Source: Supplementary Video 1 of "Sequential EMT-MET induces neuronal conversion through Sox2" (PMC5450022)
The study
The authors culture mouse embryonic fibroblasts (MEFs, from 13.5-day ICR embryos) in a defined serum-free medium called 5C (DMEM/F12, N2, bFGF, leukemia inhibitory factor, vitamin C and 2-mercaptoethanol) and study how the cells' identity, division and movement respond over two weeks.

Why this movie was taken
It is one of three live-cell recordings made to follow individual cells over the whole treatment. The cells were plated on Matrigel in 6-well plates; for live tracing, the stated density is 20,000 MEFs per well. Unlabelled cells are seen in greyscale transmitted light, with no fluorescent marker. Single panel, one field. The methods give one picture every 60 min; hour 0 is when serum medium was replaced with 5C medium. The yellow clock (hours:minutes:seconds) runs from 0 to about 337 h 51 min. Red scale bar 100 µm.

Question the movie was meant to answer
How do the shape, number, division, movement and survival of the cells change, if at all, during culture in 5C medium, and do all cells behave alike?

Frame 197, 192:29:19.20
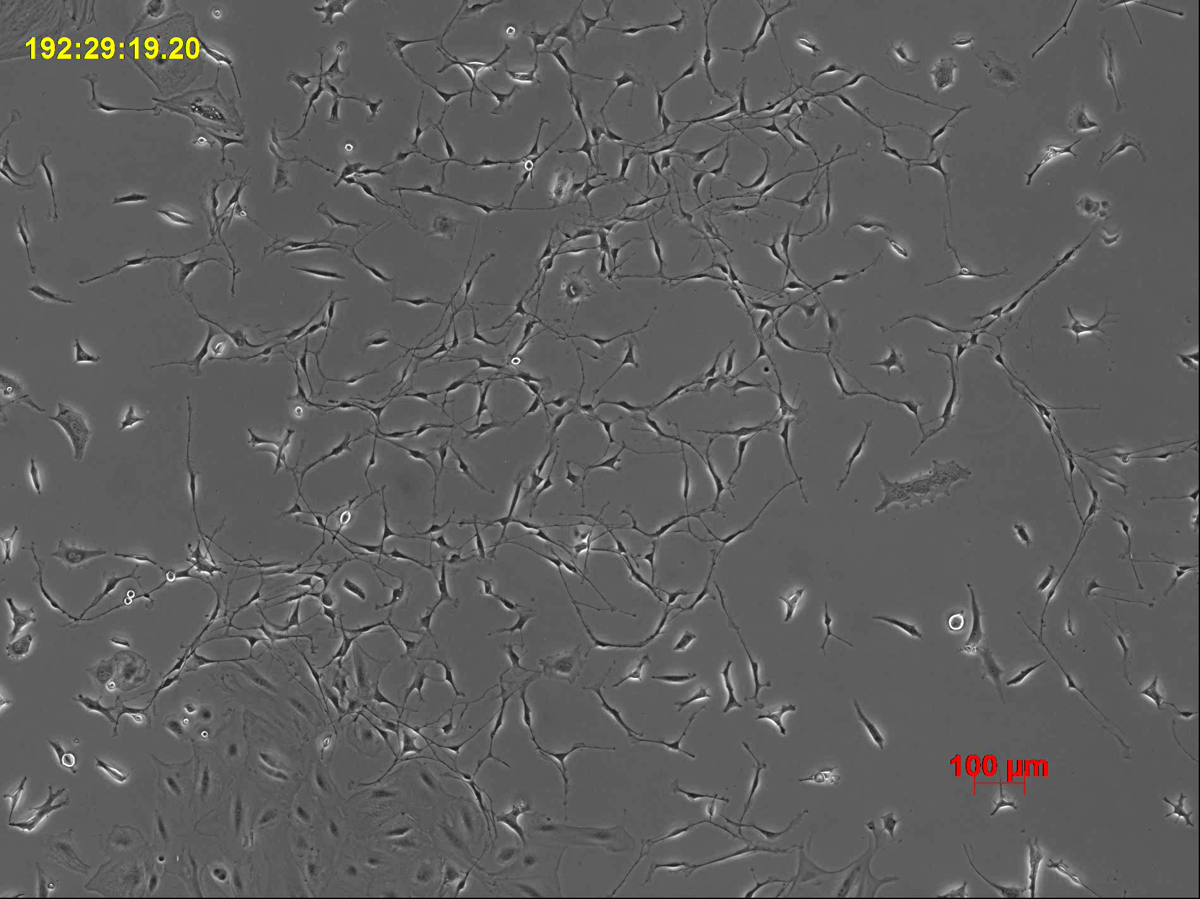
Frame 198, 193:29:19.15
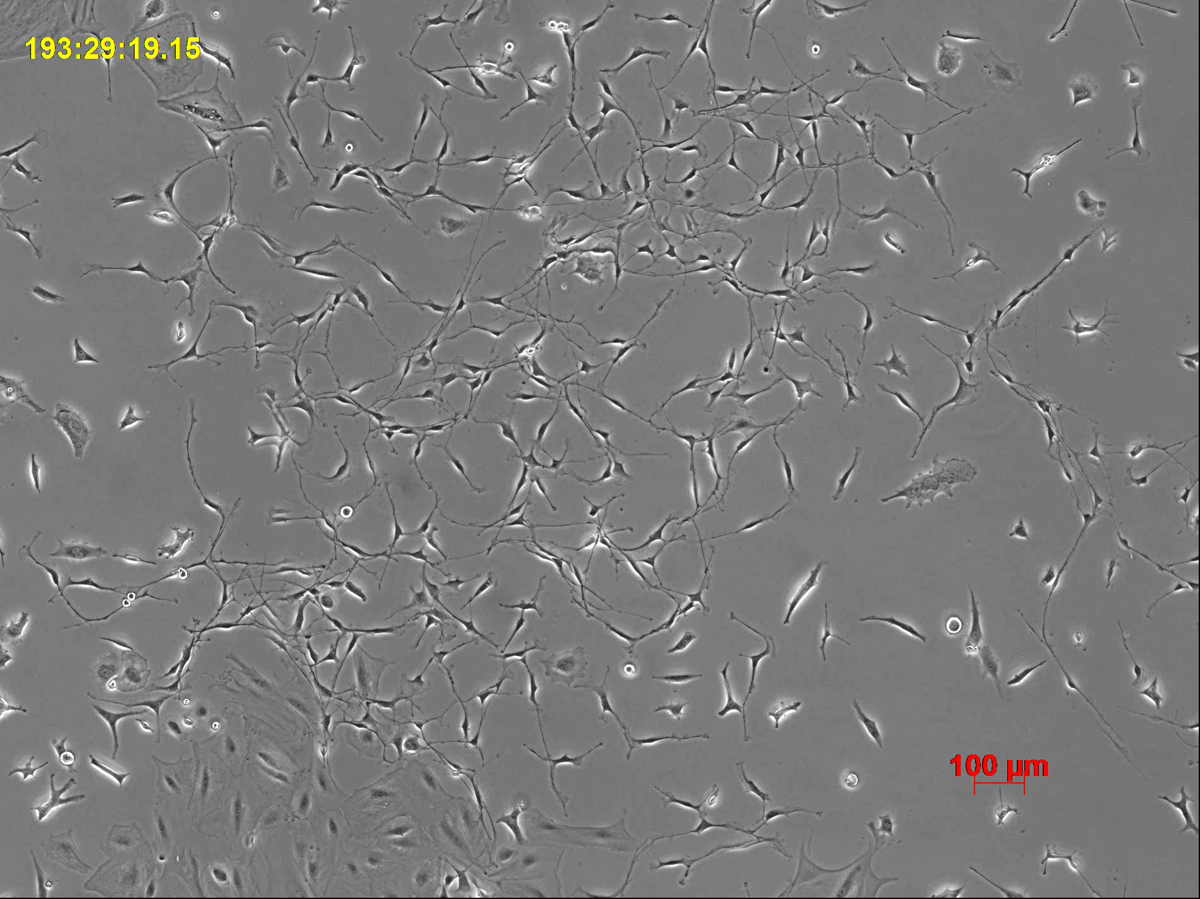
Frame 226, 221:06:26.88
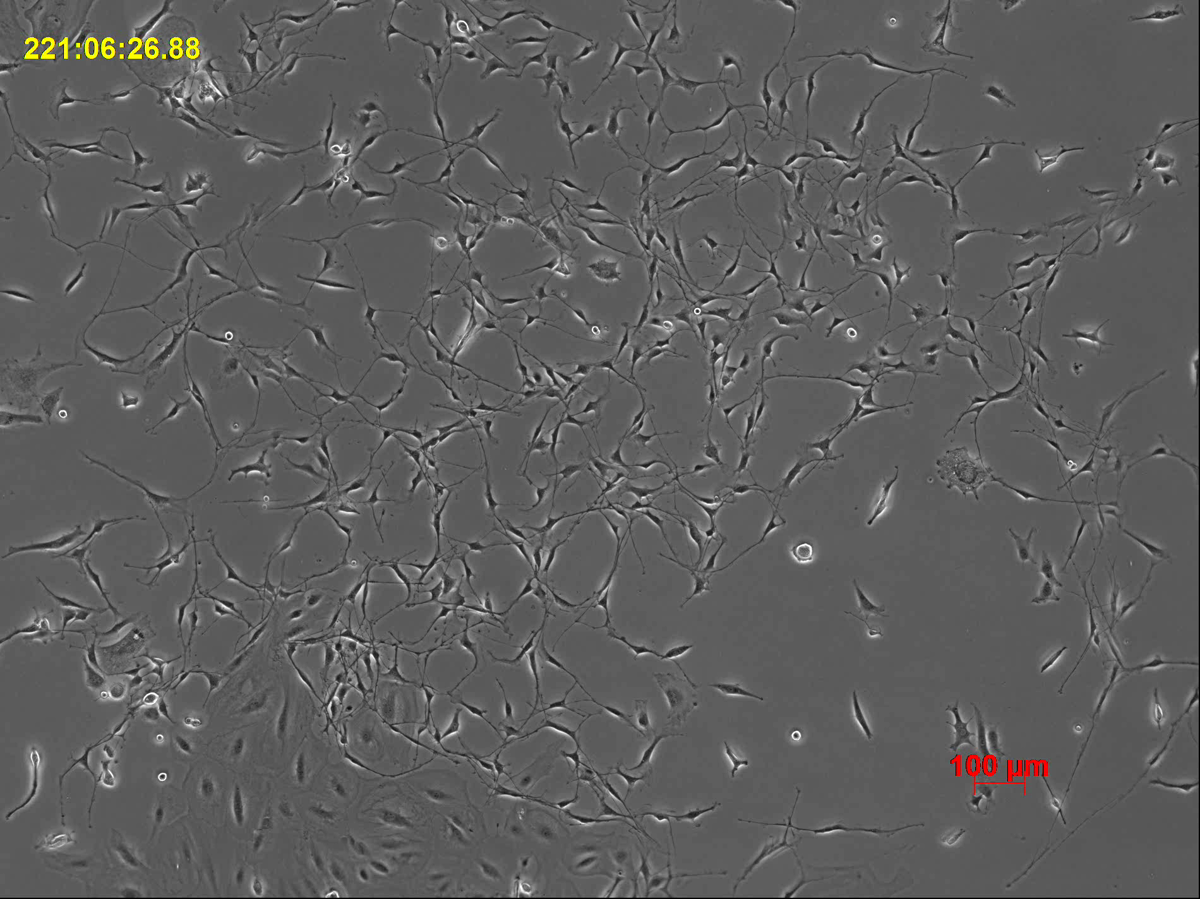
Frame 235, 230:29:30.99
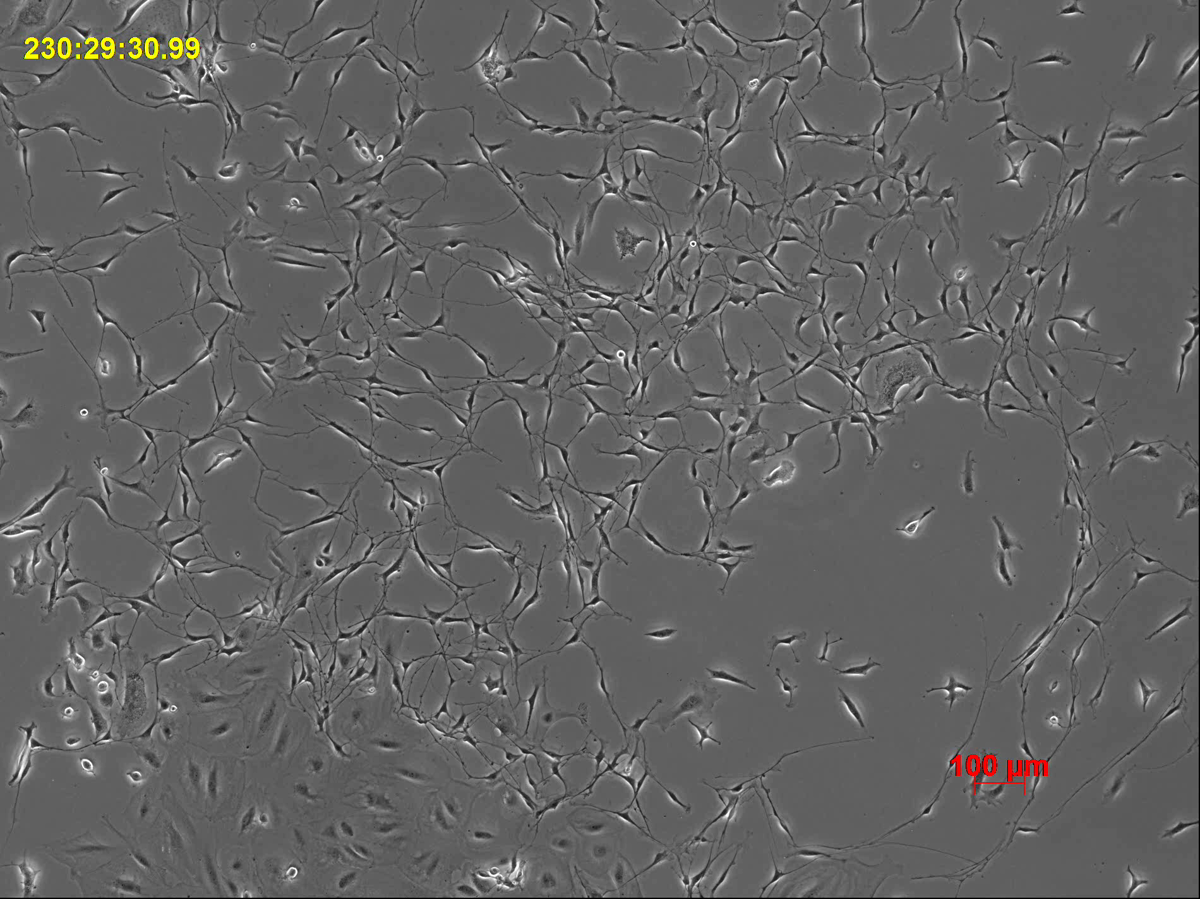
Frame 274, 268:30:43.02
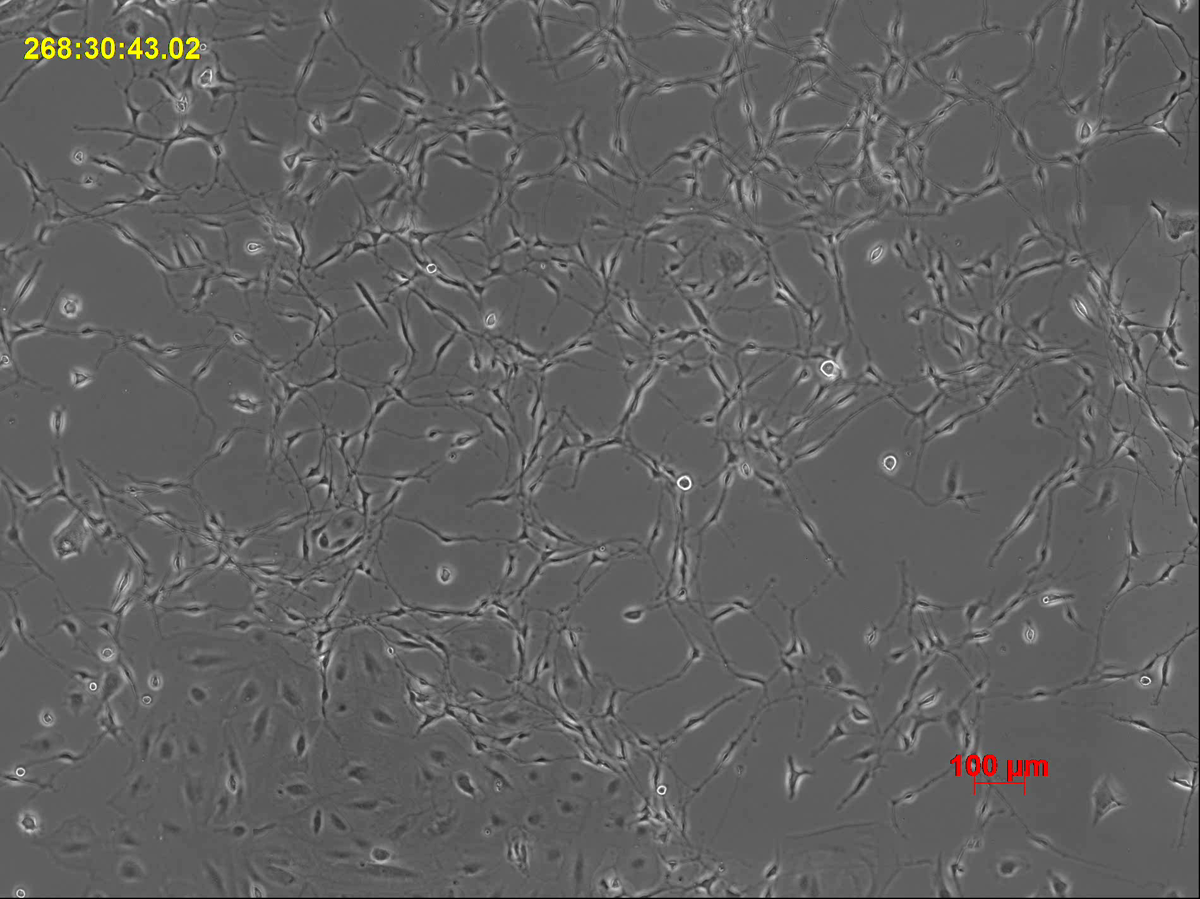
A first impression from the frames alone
The flat colony changes from a ragged sheet of elongated cells to a smooth-edged pavement. At about 182–221 h the flat cells are mostly elongated, with streaky, overlapping outlines, and slender cells lie across the colony margin. By about 279–338 h the same ground holds a smooth sheet with spaced oval nuclei, a sharp convex upper edge and polygonal outlines in places. The border becomes sharp at about the time its advance slows. This could be a mesenchymal-to-epithelial-like shift in a LIF/bFGF medium, simple crowding of flat fibroblasts, or an epithelial or mesothelial contaminant becoming confluent. Notes recorded the stalled border but not this change in organization. Morphology alone cannot prove an epithelial identity.

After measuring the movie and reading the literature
Flat cell patch becomes less streaky, stays fibroblast-like
In the one flat-cell patch filmed, the streaky texture weakened and the upper edge became simpler over about six days, but across the patch the nuclei stayed elongated, so the film does not show fibroblasts turning into an epithelium.

The test that would decide the question, junction and mesenchymal markers on this colony, cannot be run on a transmitted-light film, and no second flat colony was filmed. What follows rests on 1 colony.

Movie S3 is an overlapping view of the same field as S1: 5 of 5 frames register at unit scale with correlation 0.93-0.95, against 0.07 for S2. S1 cuts off most of the colony. S3 is titled as the example of MEF-like cells, and Supplementary Fig. 3d sample 4 appears to trace this clone from one elongated founder (visual match).

The sign that would point to epithelium fails across the colony. Pooled nuclear aspect ratio is 2.40 at frames 182-192 and 2.51 at 335-343, and about 70% of nuclei stay more than twice as long as wide. The detector tells round from long nuclei. In the upper corner that the first reader saw, nuclei do become rounder after 199-220 (3.26 to 2.22), but they were 2.29 just before, so this is a passing stretch followed by recovery, in 9-19 nuclei per frame. Spindle bundles persist elsewhere. The clearest cobblestone, at frame 298, is a brief retraction after a recording break.

Two parts hold in weakened form. Streak texture falls colony-wide, from 0.373 to 0.278 over 29 frames. Sharpness and small dark granules account for part of this: after correction it falls from 0.379 to 0.323, with partial rho -0.71. In the corner alone, the fall does not survive correction. The upper edge becomes simpler, with path/chord from 2.10 to 1.28, in 5 hand-traced frames, mostly by frame 230, earlier than claimed. The smooth arc lies where cables of neuron-like cells run; other margins are scalloped or follow giant cells. Whether cables cause the smoothness is untested.

The paper leans against a change of identity. MEF-like cells slow late in culture (Fig. 2c,d), and day-14 cells that are not neuron-like cluster with MEFs, keeping Fn1, Vim, Thy1, Snai1 and Snai2 near MEF level (Supplementary Fig. 1a-c). That fraction pools two cell classes, so it is indirect. The bulk EMT score does fall after 240 h. Rat embryonic fibroblasts are known to go from spindle to compact as motility drops (PMC8478414). I favour a settling fibroblast patch (0.65, inferred). An epithelial shift is unlikely (0.08) and a contaminant clone is not excluded (0.10). The paper shows the colony but, in what I read, not this change.

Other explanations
1. Mesenchymal-to-epithelial shift of the colony, about 0.08. For: bulk EMT score peaks near 240 h and falls by 336 h (Fig. 1j); bulk Ocln recovers day 10 to 14 (Supplementary Fig. 2e); local nuclear rounding in the upper corner. Against: no colony-wide nuclear change; bulk Epcam stays near MEF level and Fn1, Slug and Zeb1 only fall back from a day-10 peak; remaining cells keep MEF markers. Required test, junction staining of this colony, cannot be run here. 
2. Epithelial or mesothelial contaminant clone, about 0.10. For: round flat cells exist from frames 60-148. Against: early colony cells are spindle or ragged lamellar; Supplementary Fig. 3d sample 4 appears to trace it to one elongated founder (visual match only). 
3. Crowding by number, about 0.05. Against: no steady rise in detected nuclei, with incomplete detection. 
4. Mainly imaging (sharpness, granules, focus, handling), about 0.12. For: sharpness explains much of the corner's texture change; frames 265-274 and 298 mislead. Against: colony-wide decline survives both corrections.

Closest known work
PMC8478414 (opened): rat embryonic fibroblasts on circular patterns go from spindle to compact between 24 and 48 h as motility drops, keeping stress fibres. Same: an embryonic fibroblast sheet becomes less spindle-like without being epithelium. Different: imposed adhesive circles, two days, cell elongation measured directly. Left as new: only that a similar partial settling may occur in one free-growing mouse patch beside neuron-like cells. 
PMC5450022 (source, opened): same colony, classed MEF-like; organization not discussed. 
PMC4696146 (opened by keyword): first 5C paper; passages returned do not describe flat pavements. 
PMC7431633 (opened by keyword): MEF subpopulations in senescence; no match for epithelial, polygonal, flat or enlarged. 
PMC5550979, PMC6589087 (abstracts only): repulsion sharpens borders between cell types; a lead for the edge, untested.

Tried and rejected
A halo-excluding nuclear threshold found only 10-16 objects per frame; replaced. One nuclear run returned nothing; one ended before the last two bins of the corner, now completed. My first draft treated the texture fall as free of sharpness effects because contrast was constant; a check showed sharpness rising and a check showed the corner result does not survive correction, so the claim is narrowed to the whole colony. S3 as a repeat: rejected, same colony. Frame 298 as stable cobblestone: rejected. Automatic edge roughness was not built because slender cells abut the border.

